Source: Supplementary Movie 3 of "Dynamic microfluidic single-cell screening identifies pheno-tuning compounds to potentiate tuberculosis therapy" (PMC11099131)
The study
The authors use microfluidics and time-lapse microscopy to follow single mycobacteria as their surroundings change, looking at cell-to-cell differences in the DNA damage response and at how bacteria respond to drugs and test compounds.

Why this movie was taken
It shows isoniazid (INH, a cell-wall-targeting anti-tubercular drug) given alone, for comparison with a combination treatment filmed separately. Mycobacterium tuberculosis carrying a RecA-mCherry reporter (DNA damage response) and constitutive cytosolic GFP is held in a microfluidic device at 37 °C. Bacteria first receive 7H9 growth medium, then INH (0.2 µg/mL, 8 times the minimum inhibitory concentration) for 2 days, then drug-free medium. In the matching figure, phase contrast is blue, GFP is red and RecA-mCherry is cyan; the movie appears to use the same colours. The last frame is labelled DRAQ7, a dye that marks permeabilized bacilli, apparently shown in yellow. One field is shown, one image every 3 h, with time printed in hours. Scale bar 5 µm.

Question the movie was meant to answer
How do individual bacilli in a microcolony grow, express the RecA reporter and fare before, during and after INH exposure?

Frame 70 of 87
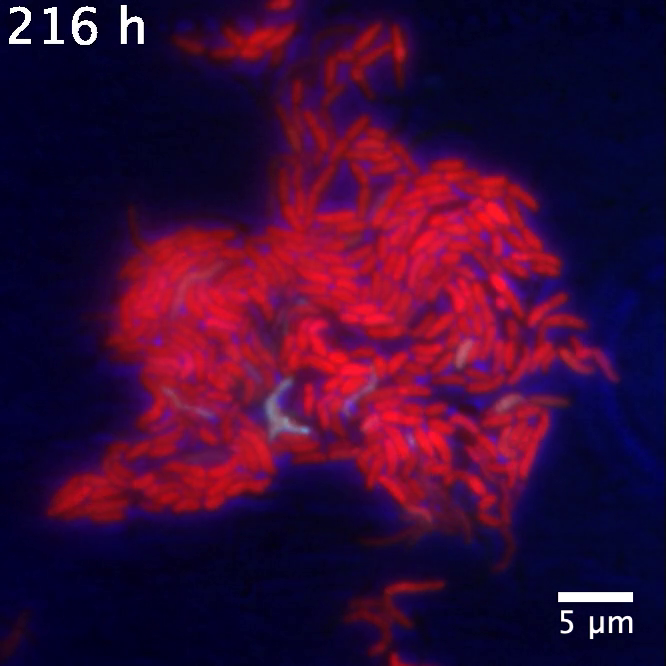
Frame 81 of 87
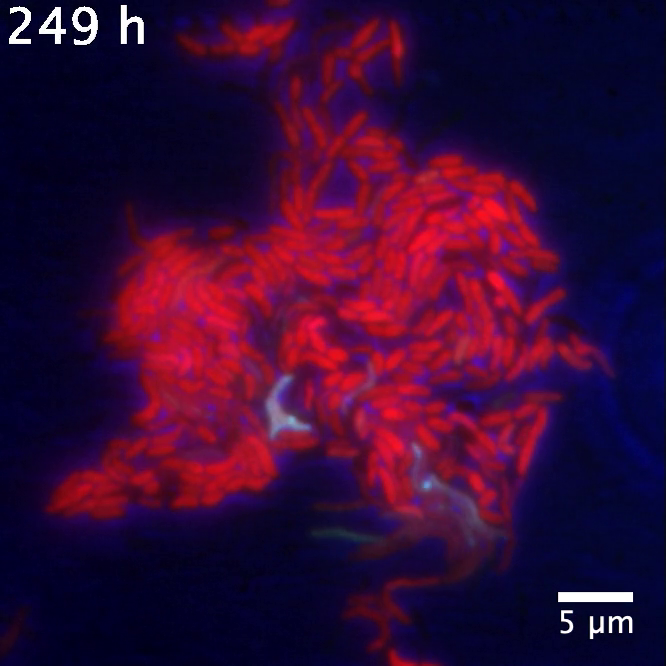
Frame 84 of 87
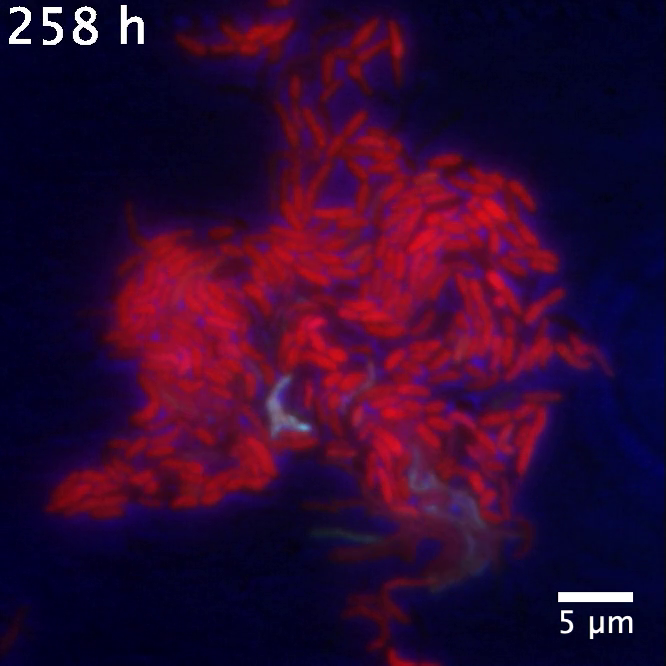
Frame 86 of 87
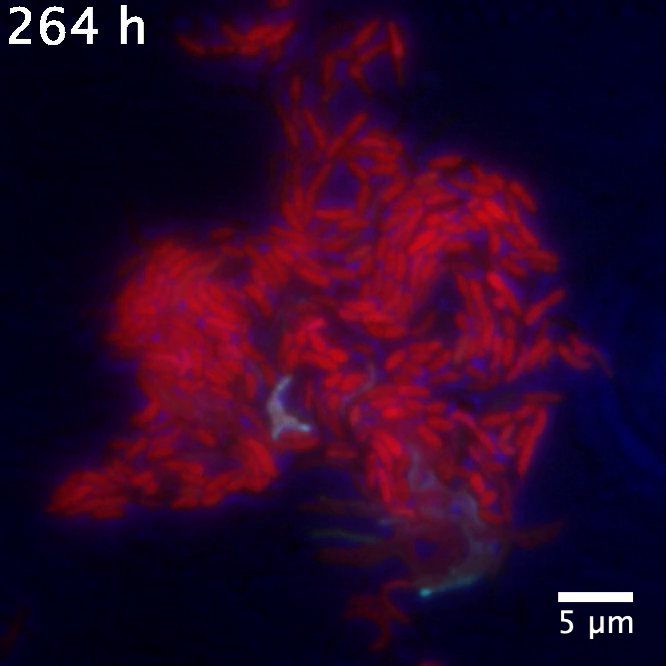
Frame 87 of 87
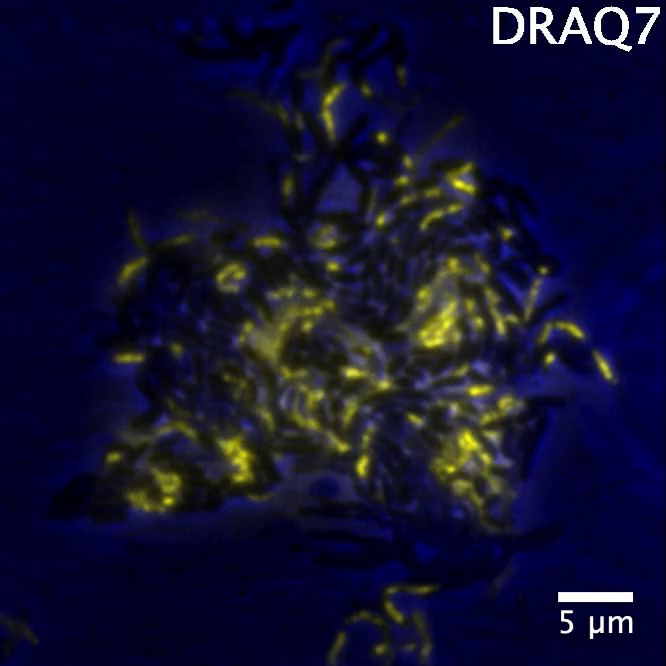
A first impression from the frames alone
RecA response arises after growth has restarted, in the regrowing lineage itself. Seen: the first regrowing rod had no marked RecA-mCherry, yet from about 222-228 h an inner strand of the bundle and the long process gain signal and foci. A new terminal focus with a trailing line appears at 261-264 h. Almost no arrested GFP-bright neighbour does this at that time. Inference: leaving arrest may expose damage, for example when replication meets lesions accumulated during arrest, or survivors may pass on a damage-prone state. Regrowth would then be a risky step and a possible source of mutation.

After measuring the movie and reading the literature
DNA-repair flares return when TB bacilli regrow
In one TB microcolony, bacilli that regrew after isoniazid showed flares of a DNA-repair protein about two days after restarting; such flares also occur before the drug, and one movie cannot tell whether regrowth makes them stronger.

Isoniazid halts this Mycobacterium tuberculosis microcolony, and a few bacilli grow again after washing. Does the RecA signal in the regrowing bundle mark a special hazard of leaving arrest? The decisive test, pulses per generation in tracked lineages before and after drug, cannot be run on one crowded, display-scaled movie.

The observation holds, for one bundle in one field. A GFP-dim tip leaves the lower-right lobe at about 171-180 h. RecA rises there 40-55 h later: the process from 17 to 74 and the inner strand from 37 to about 90 over frames 72-76, while arrested lobes change little. Both fade. A late tip rises from 10 to 68 over frames 83-86. Background clipping in about frames 55-69 and a brightness jump at frames 67-68 could hide weak early RecA, so its absence at restart is insecure.

Pulses are not peculiar to regrowers. Pre-drug cells rise from the low 20s to 64-92 and decay. Before drug 30 of 77 windows reach 10% RecA-positive area; late in the wash 0 of 85 do away from the bundle and a central GFP-poor group, against 10 of the 27 windows touching them. The windows overlap and are not cells. The plainest reading is that pulsing returns with growth, and the source states that more than half of unstressed cells pulse.

Whether regrowers pulse more is open, and some measurements point that way. In fixed boxes, 4 of 7 pre-drug groups exceed the regrowing box's peak share at the lowest threshold, but only 1 of 7 at the two stricter ones. For time-averaged share 2, 1 and 0 of 7 exceed it. The central group exceeds all 7 and stays bright; whether it grows is judged by eye. Peaks of 125-130 exceed the six pre-drug traces sampled. The brightness change may inflate these. I therefore withdraw 'same size and frequency'.

One process stops advancing at about 237 h, after its pulse, and is DRAQ7-negative at the end. In the combination movie the regrowing bundle also pulses, but so does one of 4 comparison boxes, and earlier M06 raised RecA.

The paper's INH plot pools all cells; its regrown-cell plot concerns M06; Supplementary Fig. 12 has no INH time-lapse. E. coli fluoroquinolone persisters show SOS in recovery and more mutants, but that drug damages DNA. Resumed growth-linked pulsing is most likely (about 60%), an excess after arrest possible (about 25%). Damage, cause and mutation are untested.

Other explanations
1. Leaving arrest exposes lesions or survivors carry a damage-prone state, giving more RecA than ordinary growth. About 0.25. For: the high time-averaged share in the bundle and central group; the process tip moves x 339 to 313 over frames 73-77 and then stays at 310-315 to frame 86, one process only. Against: pulses also occur pre-drug; onset is about 40-55 h after visible elongation, though earlier weak signal could be clipped; branches rise at different times. No replisome or mutation test exists.
2. Inert fusion aggregates or dying cells. About 0.1. For: translational fusion, the process stops and fades, the central group stays bright. Against: signal spreads along rods and decays; DRAQ7 yellow fraction is 0.00 in process and bundle, but 0.05 in the central box, so death there is not excluded.
3. Display or focus artefact. About 0.05. Clipping and the jump are real, but onsets come later with nearly flat controls.

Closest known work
PMC11099131 (source, opened) is nearest: states transient RecA pulses in undrugged growing mycobacteria. Same: RecA reporter and pulsing. Left as new: pulses seen in a bundle regrowing after INH, n = 1 field.
PMC6414640 (opened): E. coli ofloxacin persisters filament and induce SOS during recovery (17 persisters seen) and yield more resistant mutants, RecA-dependent. Same: response after drug removal. Differs: the drug itself damages DNA, other species, response accompanies recovery rather than coming about two days into regrowth.
PMC11304720 (search abstract only): EfpA needed for regrowth after INH; RecA not mentioned in the opening shown.
PMC5589797 (search abstract only): single-cell INH killing in M. smegmatis; RecA not mentioned in the opening shown.
The group's earlier pulse paper (ref. 22) was not found in the open collection (searches 21, 28, 34; a PMC id tried from memory failed), so post-drug pulses there cannot be excluded.

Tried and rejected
Brightness jump and clipping as the whole cause: rejected. 'Same size and frequency as pre-drug', my first conclusion: not upheld; the fixed-box test ranks regrowers high at stricter thresholds. Automatic onset counts (213 pre-drug, 81 late wash, 52 in Movie 4): moving cells give false events, so not used as rates. DRAQ7 staining of the process: none found. Movie 4 foreground area did not register growth because its fixed box was already full. A check gave no output and was rerun.

